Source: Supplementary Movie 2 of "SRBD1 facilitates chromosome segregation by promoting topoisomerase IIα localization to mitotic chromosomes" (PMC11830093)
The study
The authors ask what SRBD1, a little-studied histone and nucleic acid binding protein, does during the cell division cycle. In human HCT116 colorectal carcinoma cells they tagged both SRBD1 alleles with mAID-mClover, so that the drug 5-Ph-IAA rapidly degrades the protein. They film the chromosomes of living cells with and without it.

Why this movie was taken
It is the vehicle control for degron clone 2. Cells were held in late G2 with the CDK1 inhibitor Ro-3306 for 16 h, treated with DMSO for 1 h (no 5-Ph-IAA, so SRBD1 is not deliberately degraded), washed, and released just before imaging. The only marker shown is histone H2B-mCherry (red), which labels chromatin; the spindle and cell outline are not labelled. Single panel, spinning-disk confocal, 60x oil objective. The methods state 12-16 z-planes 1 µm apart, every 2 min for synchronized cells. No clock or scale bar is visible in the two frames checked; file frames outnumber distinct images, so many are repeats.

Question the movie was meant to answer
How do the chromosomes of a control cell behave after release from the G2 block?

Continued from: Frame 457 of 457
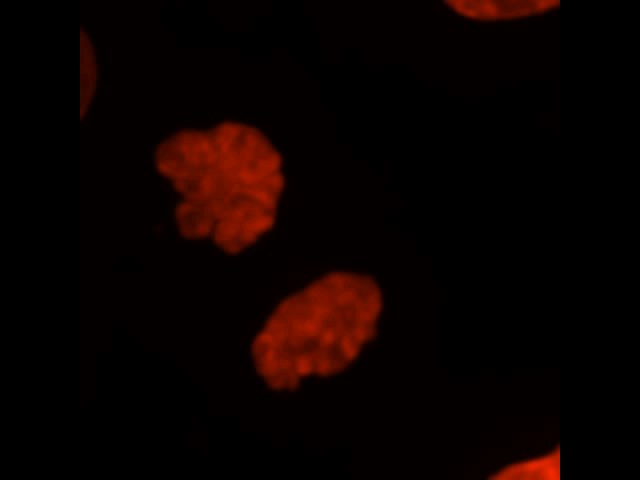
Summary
Cyclin B-CDK1 normally drives condensation and envelope breakdown. Spindle microtubules then align the chromosomes until the checkpoint permits separase to part the sisters. This HCT116 cell went through that sequence, seen only through H2B-mCherry. No clock is shown; the file holds 76 distinct images, six frames each, so at 2 min per image the movie lasts 2.5 h.

Chromatin was G2-like at frame 1, threads had condensed by frame 61, and the nuclear outline was lost by frame 92, when an open rosette was forming. The rosette nearly closed, then filled and reopened without gathering into a smaller group (104-158), and split into three unequal groups (170). The middle group became a plate that took in polar chromosomes from both sides (182-332). One rod stood clear of the plate about 4 min before sisters separated, shortly before frame 368. Loss of the outline to sister separation took about 95 min. The sets compacted (392), then decondensed into two daughter nuclei (416-457). Spindle, envelope and checkpoint activity are inferred.

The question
The chromosomes of this control cell condensed, congressed slowly, formed a plate, separated into two sets without a visible bridge, and decondensed into daughter nuclei. The movie therefore answers the question partly: clearly for this cell (frames 61, 170, 332, 368, 392 and 457), but not for controls in general. Two other released controls of the paper, both clone 1 (Supplementary Movies 1 and 7), follow the same order and take roughly 70-80 min from outline loss to anaphase at the same sampling. Unsynchronised HCT116 cells took about 23 min from rounding to anaphase in another study [PMC2719800]. Slow mitosis thus seems shared by released, imaged cells, so cell variation alone is unlikely to explain it. No depleted cell is shown in this movie, so SRBD1's role cannot be judged from it.

The faint speck beside one daughter nucleus is weak evidence for missegregation: a similar one lay outside the nucleus in G2 and recurred through mitosis. Ultrafine bridges could escape detection.

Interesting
Chromosomes waited near both presumed poles, then crossed to the plate (frames 170-332). The other two released controls show no such large polar groups, so this probably adds to the shared delay. Late centrosome separation or inefficient polar congression after prolonged CDK1 inhibition could explain it. I am confident of the delay, but not of its cause. The paper's tubulin-labelled control (Supplementary Movie 5) has both centrosomes in a nuclear notch and then a rosette around a short spindle, which makes the same reading of the notch and bay here more likely. Labelled tubulin, centrosomes and kinetochores, with unsynchronised cells as comparison, would test it; Mad1 imaging or MPS1 inhibition would show whether the checkpoint causes the wait.

The daughter nuclei differ in shape, one lobed and one oval (frame 457). Chromosome clustering or envelope assembly may have differed around the two sets, but viewing angle could contribute. My confidence is low. Full z-stacks with BAF and lamin markers, followed into G1, would show whether the lobes are real and persist.

The neighbours stayed uncondensed throughout. They may not have been in G2, or may have recovered slowly from the block. I am confident they showed no mitosis while visible, though they were only partly in view. A FUCCI reporter and a CDK1 activity sensor would separate these explanations.

